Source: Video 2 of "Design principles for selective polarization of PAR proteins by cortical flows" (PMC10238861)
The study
The authors track single PAR polarity proteins at the membrane of living one-cell C. elegans embryos (zygotes) and test whether their motion depends on that of the underlying actomyosin cortex, on clustering and on membrane binding.

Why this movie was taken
It compares four forms of PAR-3, each fused to HaloTag and sparsely labelled with a fluorescent dye so that separate spots can be followed. Shown in greyscale by near-TIRF, which images the cortex. Top left, WT: normal PAR-3. The other three carry PAR-3(∆69–82), a deletion that disrupts oligomerization, plus an added domain: top right, RitC, a membrane-targeting signal; bottom left, 2mer, a dimer-forming leucine zipper; bottom right, 4mer, a tetramer-forming one. The methods say such imaging was done at the onset of symmetry breaking; for single molecules the interval was about 100 ms, but the interval for this file is not stated. The caption gives playback as 200×. Scale bar 10 µm. No clock is printed and embryo orientation is not labelled.

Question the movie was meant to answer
How do the labelled PAR-3 spots move at the cortex, and does this differ among the four forms?

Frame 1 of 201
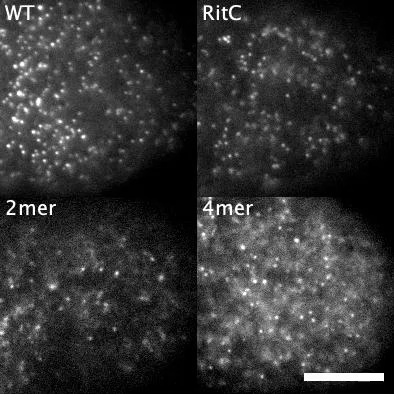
The one-cell C. elegans embryo lays down its body axis using PAR proteins on the inner face of the plasma membrane, just above a contractile actomyosin cortex. At symmetry breaking, as known from other work, this cortex flows away from the future posterior and carries anterior PARs, including PAR-3, with it. PAR-3 self-assembles through its N-terminal domain, and the resulting clusters hold to the membrane through many contacts. The experiment asks whether transport needs clustering, or just a long enough stay at the membrane: PAR-3(∆69–82) cannot oligomerize normally, and is given back either a membrane anchor (RitC) or a defined number of subunits (2mer, 4mer).

Normal PAR-3 is already at the cortex as many compact spots of uneven brightness, consistent with assemblies of different sizes, and denser toward the cell interior of the field than near the visible pole. RitC spots are also numerous but fainter. The dimer shows few distinct spots among diffuse patches; the tetramer shows discrete, mostly small spots over a strong haze, probably unbound cytoplasmic protein or molecules moving too fast to resolve. Since labelling is sparse, spot counts cannot be read as protein abundance. One frame cannot show motion, and which pole this is remains unknown.

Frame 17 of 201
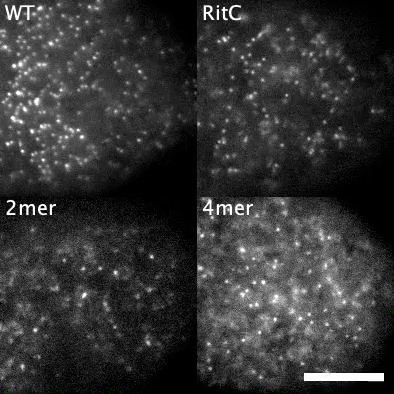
The cortex seems to be carrying stable PAR-3 assemblies along together. Normal PAR-3 keeps its constellation of spots almost intact, and most shift by a similar small step, about 0.2 µm, away from the visible pole. Shared motion with little individual wandering suggests clusters coupled to a moving actomyosin layer, although whole-embryo drift could look the same over so short a distance.

Many tetramer spots also persist. They move a few tenths of a micron in locally similar directions, inward and sideways, while the haze around them reshuffles. Four subunits therefore appear sufficient for a lasting, low-mobility hold, at least for some particles. One bright tetramer spot fades, probably by unbinding or bleaching.

The dimer holds a few spots nearly in place, but others appear or vanish and its diffuse patches rearrange. RitC keeps some landmarks while much of its pattern changes, probably because many molecules diffuse along the membrane or exchange. A difference in directed transport is not yet clear.

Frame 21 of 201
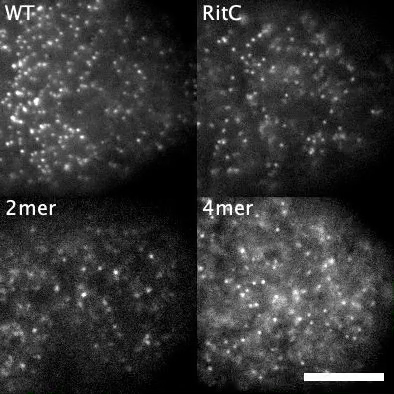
Over this short interval the long-lived PAR-3 assemblies almost stay put while the more loosely held protein around them reshuffles. Normal PAR-3 keeps nearly every spot in place; the average step is only about 0.03 µm, too small to see for any one spot, but most spots share its direction, inward. That fits the slow common shift seen earlier and a cortex still creeping, though so uniform a step cannot separate flow from drift.

The tetramer shows the contrast within one cell. A compact group of spots in the cell interior keeps its spacing, so these particles barely diffuse, whereas patches nearer the pole change shape. One bright interior spot softens into haze and a short row of signal fades, probably through unbinding, bleaching or loss of focus.

RitC and the dimer also hold several sharp spots in place among shifting patches. Some RitC molecules therefore move little despite the impaired oligomerization, perhaps because they retain other contacts with the cortex. A mixture of slow and fast particles seems likely in all three engineered forms, differing perhaps in proportion, which would need tracking to establish.

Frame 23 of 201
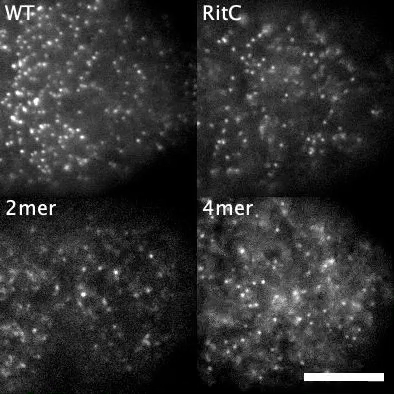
No single spot moves visibly across these two frames, yet the stable assemblies of normal PAR-3 share a very small inward step, about 0.015 µm on average. The cortex is therefore probably still creeping at its earlier pace, simply too slowly to show in one spot. The compact interior group of tetramers keeps its place and spacing to within about 0.1 µm, so these particles are not wandering freely.

RitC and the dimer also keep their sharpest spots, while fainter patches change shape and a few dimer spots dim slightly. That is consistent with weakly held molecules exchanging or diffusing around a slower population, but is too small to count as unbinding. The tetramer's haze drops by about a fifth across the cell within these two frames while its sharp spots stay; so abrupt and uniform a change is more likely image processing than protein leaving the cortex. The forms still cannot be ranked by mobility.

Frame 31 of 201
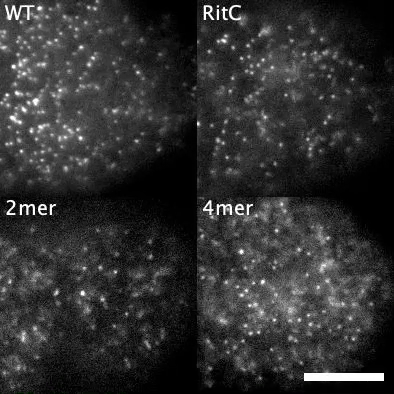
Normal PAR-3 now gives better evidence of cortical transport. Spots nearest the visible pole have moved roughly 0.15–0.3 µm, mainly inward, whereas most bright interior assemblies have moved about 0.1 µm. Such a gradient is hard to get from whole-embryo drift, the alternative left open earlier, and would fit clusters riding a cortex that flows away from the pole and slows further in. Spots keep their neighbours, so individual diffusion remains small.

The tetramer's sharp interior spots also hold their pattern, most shifting about 0.1 µm or less, while the protein around them redistributes: bright central patches break up, a dark gap fills, and new spots and a short row appear nearer the pole. Arrival from the cytoplasm or diffusion along the membrane could both explain this; the haze is also dimmer than before, which may simply unmask spots.

RitC and the dimer keep a few landmarks but gain and lose many fainter spots, and one bright dimer spot dims in place. On average their lasting spots share a step of only about 0.06 µm, inward for RitC and sideways for the dimer, too small to see in any one spot.

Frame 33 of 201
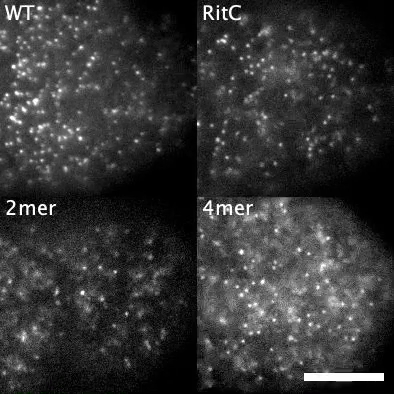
The stable PAR-3 assemblies stay almost fixed over these two frames. Normal PAR-3 keeps its constellation, including the spots near the pole that had moved inward earlier, and on average steps only about 0.02 µm inward, as expected if the slow flow simply continues.

The tetramer again separates into two behaviours. Its sharp interior spots keep their places and spacing, while the short row that had appeared nearer the pole blurs into a rounded patch with one spot remaining beside it. Some of that protein was probably only briefly or loosely held, or moved slightly out of focus. The haze also brightens by about a third across the cell within these two frames, reversing the equally abrupt dimming seen earlier; this is almost certainly image processing and not membrane recruitment.

RitC keeps most of its distinct spots. In the dimer, one bright spot dims and stretches while a fainter neighbour becomes clearer, perhaps local movement or exchange, while other bright spots stay put.

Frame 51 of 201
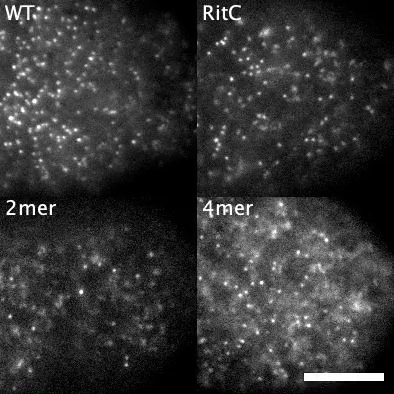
The cortex still carries the long-lived PAR-3 assemblies slowly inward. In normal PAR-3, spots toward the pole advance about 0.3 µm, against roughly 0.1–0.3 µm among the bright interior ones, and keep their neighbours, which again favours coupling to a flow over independent diffusion. Some distinct spots closest to the pole fade into blur; so small a movement could not clear them, so unbinding, bleaching or defocus is likelier.

The tetramer's stable spots now share a step as large as that of normal PAR-3: about 0.1 µm in the interior and 0.3 µm or more nearer the pole, directed inward and sideways in about equal measure. Four subunits can therefore apparently support carriage, with the same slowing further in. One bright spot dims progressively and disappears while nearby spots remain, fitting unbinding or bleaching. Meanwhile a diffuse patch builds near the pole, more like loosely held or cytoplasmic protein.

Several persistent RitC spots also shift inward by 0.1–0.4 µm, so the absence of common movement noted earlier partly reflected the short interval. Many dimer spots vanish, but the lasting ones, including the brightest, step about 0.2–0.3 µm, mostly sideways and slightly inward, so they too seem to be carried.

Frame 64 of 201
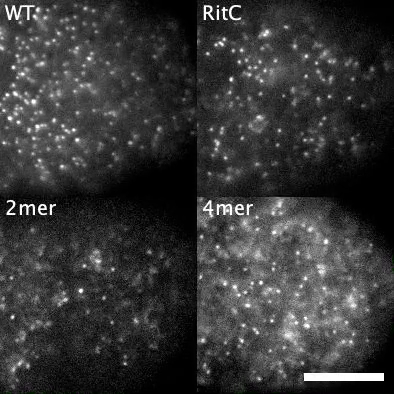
Stable PAR-3 assemblies keep riding the cortex inward, and the speed still falls with distance from the pole. In normal PAR-3, a distinct spot nearer the pole advances about 0.4 µm, whereas most bright interior clusters move 0.2 µm or less and keep their neighbours. This supports flow over whole-embryo drift.

The dimer now offers better landmarks: several spots shift about 0.2–0.3 µm, inward and sideways, while its brightest moves about 0.15 µm. Even two subunits can therefore apparently give some molecules a hold long enough to be carried, although many other spots disappear.

The tetramer shows the same gradient. Its persistent interior spots move about 0.1–0.15 µm and those nearer the pole about 0.2–0.4 µm, and both keep their spacing. The diffuse patch near their pole weakens as another builds further in, probably loosely held or cytoplasmic protein redistributing.

Several RitC spots also shift inward, by up to 0.4 µm. A ring about 2 µm across emerges among them; the membrane-anchored protein may be outlining a membrane fold or internal compartment, but its identity is unclear.

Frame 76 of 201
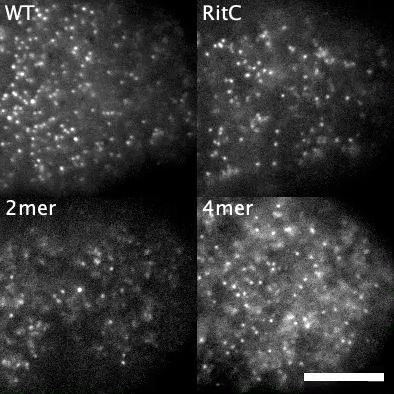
Dimers with a long enough hold now behave much like the other stable PAR-3 particles: they travel with the cortex instead of wandering. Several separate dimer spots shift together by about 0.2–0.3 µm, inward and slightly sideways, and the brightest moves nearly as far, about 0.2 µm. Other dimer patches loosen and re-form, so lasting particles are still a minority among weakly held ones.

Persistent RitC spots also shift inward by about 0.1–0.3 µm. The ring breaks into an irregular cluster, so it was a short-lived arrangement, which makes a stable compartment less likely. Normal PAR-3 keeps its constellation, with bright interior clusters moving roughly 0.1–0.2 µm and some nearer the pole slightly more.

Sharp interior tetramers advance least, about 0.15 µm or less, yet keep their spacing. Flow speed may simply differ between embryos, so this does not show weaker cortical coupling. One tetramer spot fades and another dims while neighbours persist, fitting unbinding or bleaching; the diffuse patch near the pole disperses as bright signal gathers elsewhere.

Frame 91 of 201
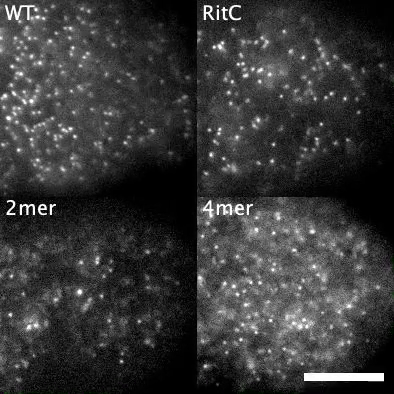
The cortex keeps carrying lasting PAR-3 particles slowly inward, with little drift relative to their neighbours. In normal PAR-3, bright interior clusters move about 0.3 µm or less and several spots nearer the pole about 0.4 µm, again fitting a flow that slows further in.

Persistent RitC spots move roughly 0.1–0.5 µm, many of them inward. The dimer's brightest spot steps about 0.2 µm sideways while others shift 0.1–0.3 µm, some inward. Nearby dimer patches blur or reassemble, so weakly held protein still turns over around the stable few.

Most interior tetramers move less than 0.1 µm, but nearer the pole individual spots part company: one moves about 0.4 µm inward and sideways, while two others move about 0.6 µm outward and sideways and then hold their new places. Neighbours going opposite ways cannot all be riding one flow, so this is probably local diffusion, uneven cortical deformation or brief detachment and recapture. The bright signal that had gathered loosens, leaving a group of distinct spots; loosely held or cytoplasmic protein has probably dispersed around firmly bound particles.

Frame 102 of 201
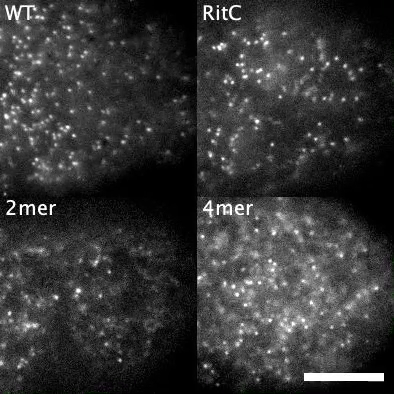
The cortex keeps carrying the lasting PAR-3 particles slowly inward, while linear structures appear in two of the embryos. Near the tetramer's pole a short row of signal lengthens into a line about 5–6 µm long, with a few spots along it. RitC, too, shows a streak about 3 µm long and a row of about six spots spread over about 5 µm, so lines are not peculiar to the tetramer. They may be shallow surface folds or cortical ridges that bring more labelled protein into the imaged layer; in other work contractile actin bundles pull the zygote's surface into ruffles (PMC13630317). Two sharp tetramer spots dim and disappear in place, fitting unbinding or bleaching, while most interior neighbours move less than 0.1 µm.

Normal PAR-3 keeps its constellation; clusters toward the pole advance about 0.3–0.5 µm and many interior ones about 0.2 µm. Their shared path now bends, gaining a sideways component of about 0.1 µm at all distances from the pole, so either the flow has turned or the embryo has shifted slightly. Persistent RitC spots move inward by roughly 0.1–0.4 µm.

The dimer's brightest spot shifts only 0.2 µm, but a second spot becomes distinct beside it and others vanish, so exchange of weakly held protein remains likely around few stable particles.

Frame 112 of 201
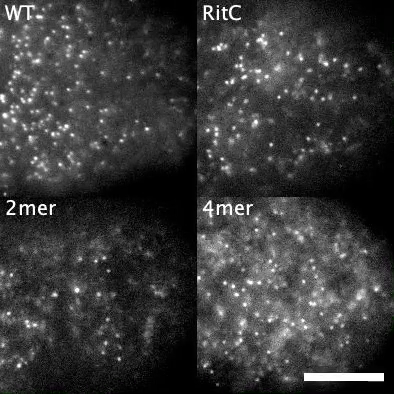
The tetramer's loosely held signal reorganises while its firmly bound particles stay put. The line near its pole breaks up: most of it fades as its outer part condenses into a bright patch beside a persistent spot, and an elongated diffuse patch builds further in, then starts to loosen. Sharp interior tetramers move less than 0.1 µm, and others dim or vanish. A fold or ridge, proposed earlier, now seems less likely, since nearby spots were not visibly pulled along. The signal may instead lie just beneath the cortex, perhaps in cytoplasm or on an internal membrane.

The dimer shows a similar separation. A streak about 4 µm long emerges near its pole and patches elsewhere resolve into spots or fade, yet several lasting dimers, including the brightest, share a step of about 0.1–0.2 µm, inward and slightly sideways. Cortical flow or small embryo drift would fit.

Normal PAR-3 keeps its constellation, moving about 0.2 µm. Many RitC spots shift inward by up to 0.3 µm, while others appear or vanish.

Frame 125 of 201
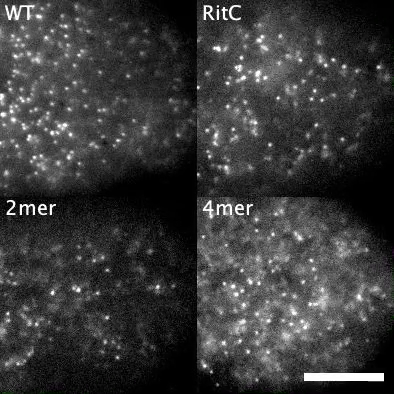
The cortex keeps carrying long-lived PAR-3 particles inward, while the tetramer shows that loosely held protein can gather without disturbing firmly held neighbours. A diffuse tetramer patch builds beside a close pair of spots, becomes brightest partway through, then loosens, yet the pair barely moves. Local cortical contraction should have pulled those spots inward, so a pool in the cytoplasm or on an internal membrane beneath the cortex is likelier. The earlier elongated patch also breaks up, while most sharp interior tetramers stay within about 0.1 µm.

Normal PAR-3 keeps its constellation, with many distinct spots moving about 0.15–0.45 µm, inward and sideways. Persistent RitC spots share shifts of about 0.15–0.4 µm. Several lasting dimers move 0.1–0.4 µm, while the brightest resolves into two close spots. It may have been an unresolved pair or aggregate coming apart, or a second molecule may have bound beside it, so its own step can no longer be read simply. The dimer's streak near the pole fades as a curved band of signal forms further in, again suggesting a changeable pool around more stable particles. Carriage is therefore visible without normal oligomerization, though differing flow between embryos prevents ranking the forms.

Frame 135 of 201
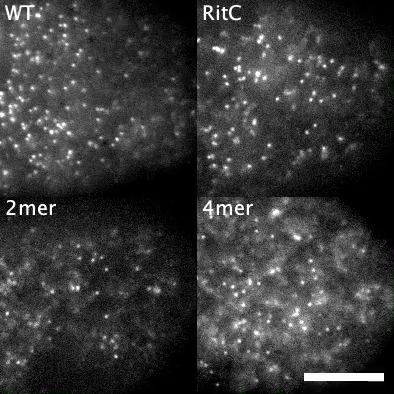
The tetramer's loosely held signal takes on rounded outlines while firmly bound particles keep their places. Near the pole, a diffuse patch opens into a faint, incomplete ring about 4 µm across. Further in, a short streak forms, and two elongated bright patches toward the cell's side strengthen, outlasting a bloom of haze. Protein diffusing freely in cytoplasm should not draw such edges, so the signal probably follows internal membranes or shallow surface folds. That reopens the fold explanation I had judged less likely. Most sharp interior tetramers move less than 0.1 µm, though one or two near the streak vanish, fitting unbinding or bleaching.

Elsewhere the lasting particles keep travelling with the cortex. Normal PAR-3 clusters shift inward by about 0.1–0.3 µm, and many RitC spots by 0.1–0.4 µm. Several dimers share a step of roughly 0.2 µm, including the brightest pair, whose spots become better separated. The dimer's curved band fades to a few spots, as expected of a changeable pool.

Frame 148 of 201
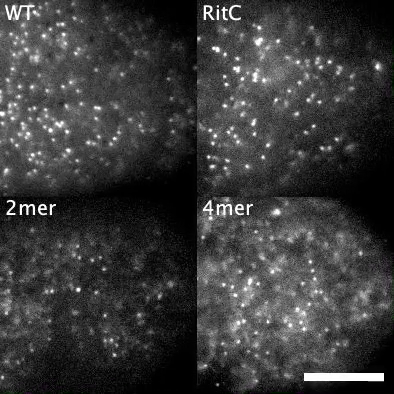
The cortex appears to carry lasting PAR-3 particles fastest near the pole, and this pattern now shows in three of the forms. Normal PAR-3 clusters nearer the pole move inward by roughly 0.3–0.5 µm, against 0.1–0.3 µm for most interior ones. RitC spots follow a similar gradient. In the tetramer, a sharp spot close to the pole travels steadily about 0.4–0.5 µm inward while most interior spots move 0.15 µm or less. The interior tetramers' small steps may therefore partly reflect where they sit in the flow.

Several dimers shift about 0.1–0.3 µm inward. One of the bright pair disappears while its partner stays bright, fitting unbinding or bleaching.

The tetramer's incomplete ring and the inner of its two elongated patches disperse gradually, while the outer patch remains compact. Such short-lived outlines weaken the surface-fold reading and suit mobile internal membranes or cytoplasm. Another diffuse patch clears to leave two distinct spots, perhaps tetramers previously obscured or newly captured.

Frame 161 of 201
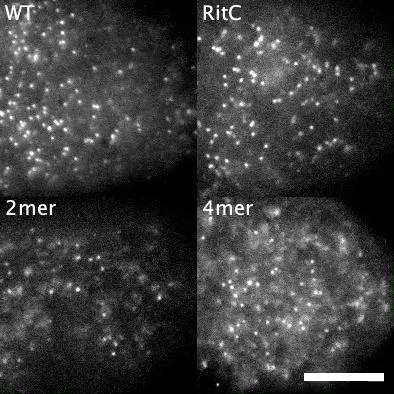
The cortex keeps carrying lasting PAR-3 particles inward in three of the forms, while the tetramers creep, now more sideways than inward. Normal PAR-3 clusters nearer the pole move about 0.3–0.45 µm, against 0.2–0.3 µm for many interior ones. Many RitC spots shift by 0.1–0.4 µm. A bright RitC signal closest to the pole persists, then breaks into two dimmer spots, probably separate molecules or an aggregate coming apart. Several dimers shift about 0.15–0.35 µm, although the brightest barely moves and one neighbour disappears.

The sharp tetramer near the pole that had travelled steadily now moves only about 0.15 µm and dims. Around it, a few other spots near the pole move 0.3–0.6 µm but in different directions, so this interval shows little common inward step there. Most interior tetramers move about 0.1 µm. Local flow may have slowed, leaving individual wandering or uneven deformation more visible. One spot in an interior tetramer group vanishes while its neighbours stay put, fitting unbinding or bleaching. Diffuse signal meanwhile forms a short streak and a compact patch toward the cell's side, again suggesting a mobile pool beneath the cortex.

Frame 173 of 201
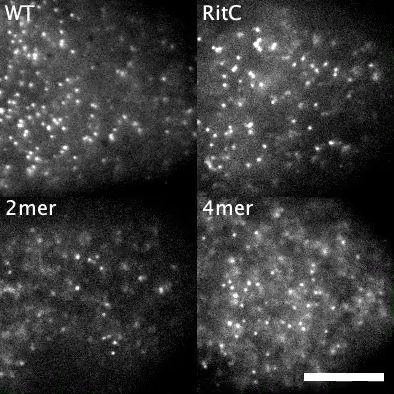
The cortex appears to be capturing new tetramers directly into its firmly held population. At least two sharp spots, one in the cell interior and one well toward the side, become distinct early in this interval, then persist almost in place. Binding from the cytoplasm fits this, although a particle rising into focus would look similar. Two bright diffuse patches also shrink to leave compact spots, and the branched signal near the pole breaks up, while established interior tetramers mostly move 0.1 µm or less. The bound set is therefore being renewed as well as lost.

Normal PAR-3 clusters keep their constellation and move roughly 0.15–0.35 µm, mostly inward. Persistent RitC spots shift 0.1–0.45 µm, but several members of an oblique row fade, probably through unbinding, bleaching or defocus. Lasting dimers move 0.1–0.2 µm, and one patch nearer the pole tightens into a distinct spot. The tetramers' smaller steps may still reflect slower flow in that embryo.

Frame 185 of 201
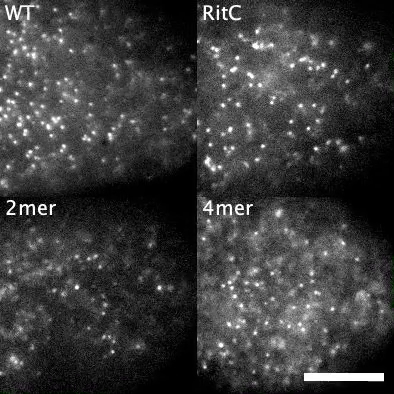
The long-lived PAR-3 particles continue to behave as cargo of a slow cortical flow, while the tetramers show how little a firm hold depends on what surrounds it. Interior tetramers keep their places to within about 0.15 µm, yet a bright signal among them stays put for most of the interval and then dims rapidly and disappears. Unbinding, bleaching or dispersal of a small pool beneath the membrane could explain this. Near the pole, branched signal gathers into a rounded patch about 2 µm across, again suggesting a mobile pool. A tetramer toward the side brightens in place, perhaps by gaining subunits or settling into focus.

Normal PAR-3 clusters shift about 0.15–0.4 µm, mostly inward, and keep their neighbours. RitC spots move similarly, one near the pole by about 0.5 µm, while a curved RitC group straightens into a row, so its members do not travel as one rigid aggregate. The brightest dimer barely moves and one nearer the pole shifts about 0.3 µm, while another blurs away and a diffuse patch brightens far inside.

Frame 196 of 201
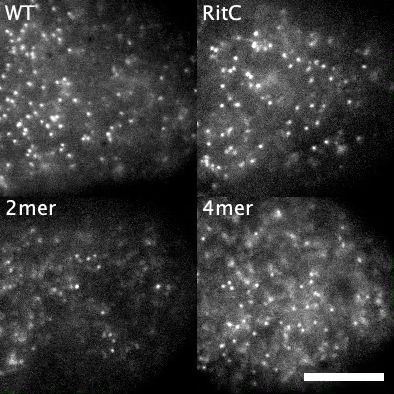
The long-lived PAR-3 particles still sit in a slowly moving cortex, while the pool around the tetramers rearranges. A dark gap about 2–3 µm wide gradually opens near the tetramer's pole, perhaps where an organelle that excludes the labelled protein comes close to the cortex. The rounded patch beside it loosens and another further in breaks up, yet sharp interior tetramers nearby stay within about 0.1 µm, so their hold does not depend on this pool. Other tetramers dim or vanish, fitting unbinding or bleaching, and one near the cell edge moves about 0.3 µm outward, against the inward trend.

Normal PAR-3 clusters shift about 0.1–0.35 µm, mostly inward. Many RitC spots move 0.2–0.4 µm, and a tight RitC row spreads into separate spots, consistent with independently anchored molecules. The brightest dimer moves only 0.1 µm and one nearer the pole 0.25 µm inward, while another disappears. Carriage without normal oligomerization still holds for RitC and some dimers. Lasting tetramers share only a small step, under 0.1 µm on average and mainly sideways, though slightly larger nearer the pole, so they still creep together in what looks like a slower flow.

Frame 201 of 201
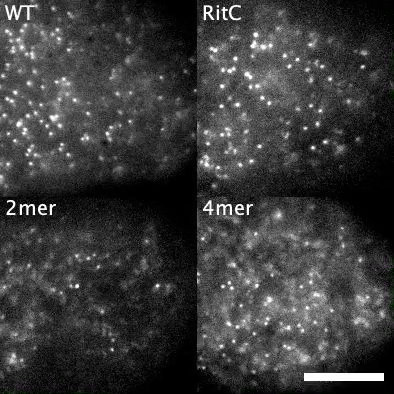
The long-lived PAR-3 particles stay in their slow-moving cortex to the end, with steps near the limit of measurement in this short interval. Normal PAR-3 keeps its constellation and shifts about 0.05–0.2 µm, mostly inward. RitC spots move similarly, those nearer the pole by 0.15–0.2 µm, while one spot becomes distinct and another blurs, fitting exchange or focus change. The brightest dimer barely moves and another softens.

Interior tetramers stay within 0.1 µm, including a tight trio, as nearby diffuse protein gathers into a bright patch. The dark gap near their pole persists and a smaller one opens further in without pushing neighbouring spots aside, again suggesting organelles in a pool beneath the cortex.

Over the movie, firmly held particles of all four forms advance with their neighbours and wander little from smooth paths, so normal oligomerization seems dispensable for carriage. The tetramers are no exception: those lasting most of the movie travel about 1.5 µm, but much of that came in the first third, after which they slowed. Without a cortical marker, slower flow in that embryo is a likelier reason than weaker coupling, but is not proven.

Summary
PAR-3 stays with the cortex when it binds long enough, and a moving cortex can then carry it. All embryos already have cortical spots at frame 1. Normal PAR-3 keeps its constellation while moving away from the visible pole, about 2.4 µm for long-lasting clusters by frame 201 and 4 µm or more for the fastest. Spots nearer the pole move faster throughout, as in other work, where flow is slower toward the anterior (PMC13630317); this pole is therefore probably posterior. The embryo's outline does not move inward with the spots, so whole-embryo drift cannot explain the motion. From about frame 91 the path bends sideways. RitC spots move similarly, about 2–3.5 µm, and somewhat faster late in the movie.

Lasting dimers, few in number, mostly travel 1–3 µm, inward and sideways. Long-lasting tetramers travel about 0.6–2.5 µm, also farther nearer the pole. They keep pace with normal PAR-3 until about frame 50, lag by frame 76, then slow to less than half its speed. The frame interval is not stated. If it were the roughly 100 ms used for single molecules, normal PAR-3 would move about 7 µm/min, within the published range of cortical flow (average peak about 6.8 µm/min in PMC6417861).

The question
The movie answers this in large part. Lasting spots of all four forms move slowly, in locally similar directions and with little individual wandering. The gradient from pole to interior is clearest in normal PAR-3 and the tetramer and weaker in RitC and the few lasting dimers. Normal oligomerization therefore seems unnecessary for carriage, provided binding lasts. The forms differ in their backgrounds and persistence: dimers show few stable spots among changing patches, tetramers show strong haze, and many RitC spots appear and disappear.

Mobility cannot be ranked. Each form comes from one embryo, no cortical marker shows local flow, spots lost between frames are ambiguous, and selecting lasting spots favours slow particles.

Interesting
1. The tetramers slow partway through (roughly frames 76–101) while normal PAR-3 and RitC do not. The flow in that embryo may have weakened, or may pulse; weaker coupling of tetramers is less likely, because their early motion matches normal PAR-3. I am sure of the slowing and unsure of the cause. Imaging tetramers together with labelled myosin or actin would test it.

2. The brightest dimer lags three neighbours between frames 33 and 91 (about 0.4 against 0.6–0.8 µm), then resolves into two spots around frames 119–140. One disappears, and the other moves about as far as its nearest neighbour. It may be an aggregate or unresolved pair, so its lag may not belong to one molecule. I am fairly sure of the splitting and unsure of the cause. Calibrated brightness and photobleaching steps would test it.

3. RitC spots look sharper by frames 102–201 than at frame 1. Those that last brighten about 1.7-fold, and the diffuse signal around them rises by a similar factor, so focus, illumination or display scaling is a likelier cause than clustering, and bleaching of the background is excluded. Fixed-focus imaging with a calibrated display would settle this.

4. Signal forms a line, a partial ring and dark gaps in the tetramer (frames 102, 135, 196–201), a ring, a streak and a row in RitC (frames 64 and 96–106) and a streak in the dimer (frame 112), beside largely undisturbed spots. Surface folds or organelles beneath the cortex may shape a loosely held pool. I am sure of the patterns and have low confidence in this reading. Two-colour imaging with membrane and organelle markers at several depths would test it.

